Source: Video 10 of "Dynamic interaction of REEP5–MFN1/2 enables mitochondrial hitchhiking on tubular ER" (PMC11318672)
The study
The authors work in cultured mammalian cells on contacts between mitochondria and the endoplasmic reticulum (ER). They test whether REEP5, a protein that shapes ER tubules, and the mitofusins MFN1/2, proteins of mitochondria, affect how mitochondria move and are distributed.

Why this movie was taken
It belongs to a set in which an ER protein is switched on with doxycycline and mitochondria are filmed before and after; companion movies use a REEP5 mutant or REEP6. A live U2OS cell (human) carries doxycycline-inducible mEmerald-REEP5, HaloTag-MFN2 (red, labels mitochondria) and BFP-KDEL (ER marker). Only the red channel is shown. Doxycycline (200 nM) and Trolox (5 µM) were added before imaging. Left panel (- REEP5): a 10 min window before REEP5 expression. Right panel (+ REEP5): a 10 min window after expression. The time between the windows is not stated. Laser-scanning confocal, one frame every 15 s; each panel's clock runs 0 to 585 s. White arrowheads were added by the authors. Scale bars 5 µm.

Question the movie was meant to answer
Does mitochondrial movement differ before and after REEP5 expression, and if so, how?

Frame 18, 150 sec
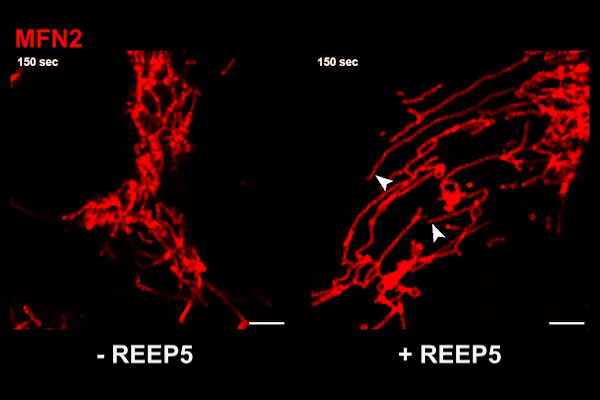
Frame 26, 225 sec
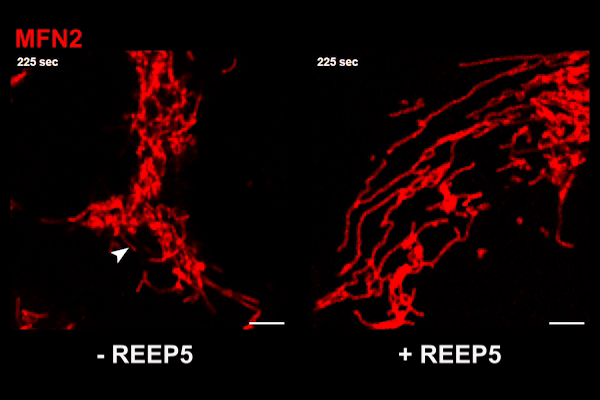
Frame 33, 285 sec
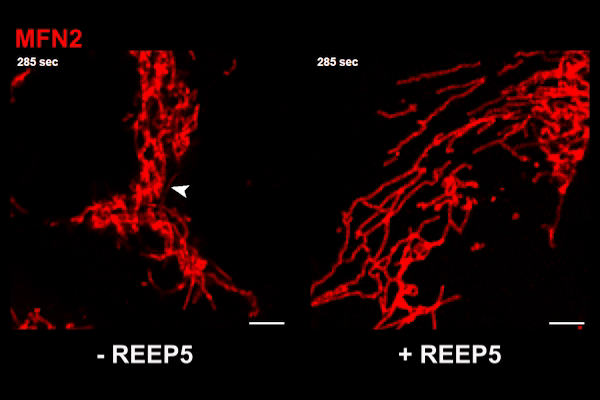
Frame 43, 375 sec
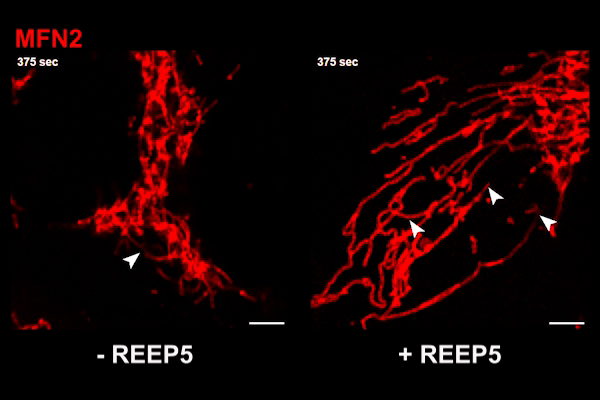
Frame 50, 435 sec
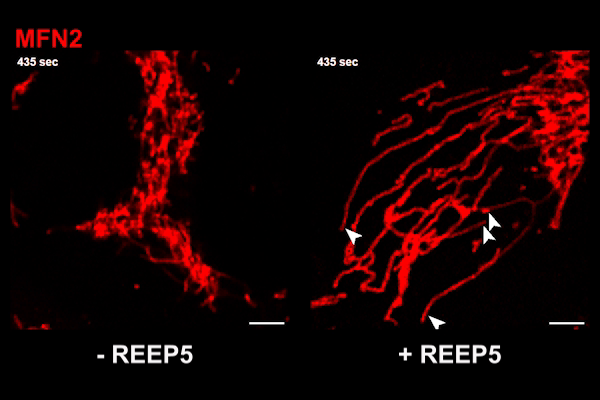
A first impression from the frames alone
One site sends repeated probing tubules along nearly the same line, each reaching farther. Seen: a straight thin tubule of about 8 µm is present at 195 s but not at 180 or 210 s. A second run reaches about 11 µm by 270 s and is shortened and branched by 285 s. A third run passes the same region and reaches the central mass's side by 375 s. All start from the clump's outer end and point inward. Inference: this looks like search and capture along one persistent track, with failed attempts ending in retraction until a tip is held. A moving ER tubule that grips the tip, or a motor team on one microtubule, could produce it. The notes describe the runs separately but do not treat them as repeats of one process.

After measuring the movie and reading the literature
Reaching mitochondrial tubules fan out, not one track
In one cell, three successively longer mitochondrial tubules grow from one clump, but in the image they lie on different lines and the last two are probably one partly shortened tubule, so this looks like the known extending and retracting of mitochondria rather than repeated probing along one track.

What speaks against the claim comes first. None of the three pairs of runs shares a line within a tubule's width at full reach, and only one of the two returns follows a full withdrawal. The tests that would show a track, ER and microtubules imaged with mitochondria, cannot be run on this one-colour movie.

What is seen: in one cell, after REEP5 expression, a thin straight tubule of 8 µm stands at 195 s but not at 180 or 210 s. A second reaches 13 µm at 270 s. A third grows from 8 µm at 300 s to 14 µm at 315-345 s and 25 µm at 375 s, beside the central mass. Rising reach is real, three of three.

The paths point at 39°, 19° and 26°. They separate by up to 2.7, 1.8 and 1.4 µm, for a tubule about 0.5 µm wide, and drift correction does not reduce this. One stable tubule traced 30 s apart gives 0.16 µm on average. By the first reader's own test a fixed track is refuted. A softer version survives: if the paths are allowed to slide by more than 1 µm, runs 1 and 3 nearly coincide (0.24 µm mean), and run 1 also lies fairly near the 375 s tubule (0.46 µm). A swinging track is therefore possible, though measured drift does not provide that slide.

Nor are there three clean attempts. After run 2, about 8 µm of branched tubule remains and then appears to grow again; continuity across 15 s gaps is inferred. The clump sends protrusions elsewhere too, and run 1 begins near the cropped edge.

Before REEP5 induction, one site in the left panel extends, retracts and re-extends at 195, 225 and 240 s, with mean separations of 0.09-0.34 µm whichever way drift is treated. This is one site, in a cell that still has its own REEP5. It shows only that induced REEP5 is not needed for such probing.

The best explanation is ordinary mitochondrial dynamic tubulation, published with its motor and its preference for ER contacts (PMC7478960) and reviewed together with a search model for peroxisomes (PMC10215794). Motors, microtubules, ER grip and capture are all untested here. None of four companion movies, checked by eye, showed the claimed sequence.

The source paper counts these movements in Fig. 4M and shows release and recatch of a mitochondrion by ER in Fig. 3 and Video 6, but I found no treatment of these runs as repeats. Nothing is established as new: this is known behaviour with an over-read geometry.

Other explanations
1) One persistent but moving track used by the runs. For: common base region; run 1 vs run 3 drops to 0.24/0.79 µm if slid about 1.4 µm. Against: measured drift does not supply that shift; run 1-2 stays 0.69/1.28; angles differ by 13-20°. About 12%.
2) One fixed track, as claimed. Against: separations 1.4-2.7 µm maximum, with and without drift correction. About 3%.
3) ER tubule gripping the tip, released and recaught. For: seen by the authors in Fig. 3A and Video 6. Untested here: ER was labelled but not shown. Can coexist with ordinary tubulation; about 25% that it contributes to run 3.
4) Focus change. Single plane; could explain run 1, seen once; about 15% for run 1, unlikely for the stepwise growth at 300-375 s.
5) Drift or repeated frames: rejected.

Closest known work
PMC7478960 (Qin 2020; opened), nearest: thin tubules rapidly extended and retracted by KIF5B along microtubules, mostly at ER contacts, still frequent after Mfn1/2 knockdown. Same: extension, retraction, network building. Differs: no repeats from one site along one line in the passages read.
PMC10215794 (review; opened): mitochondrial protrusions extend, retract and fuse; models protrusions as a search of the cytoplasm for peroxisomes.
PMC11318672 (source; opened): catch-release-recatch at a mitochondrial tip, with ER visible.
PMC6013701 (search abstract only): retraction of rod-shaped mitochondria during transport.
Left as new: nothing established; repeat use of a line by one site is an unproven detail.

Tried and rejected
Drift correction did not merge the runs. Free sliding does bring runs 1 and 3 together, but it also makes unrelated straight segments look alike, so it is a permissive bound. In the -REEP5 panel the 330-360 s tubules are 0.74-1.00 µm from the earlier ones raw, and 0.18-0.54 µm after local drift correction: undecided. That panel is not a REEP5-null control, since endogenous REEP5 remains and doxycycline had been added. The dark zone as nucleus: by-eye placement from Fig. 4J puts the nucleus toward the lower right, unregistered. Literature searches found nothing closer. Cannot be run here: ER and microtubule overlay, faster imaging, z-stack, dynein or mitofusin loss.

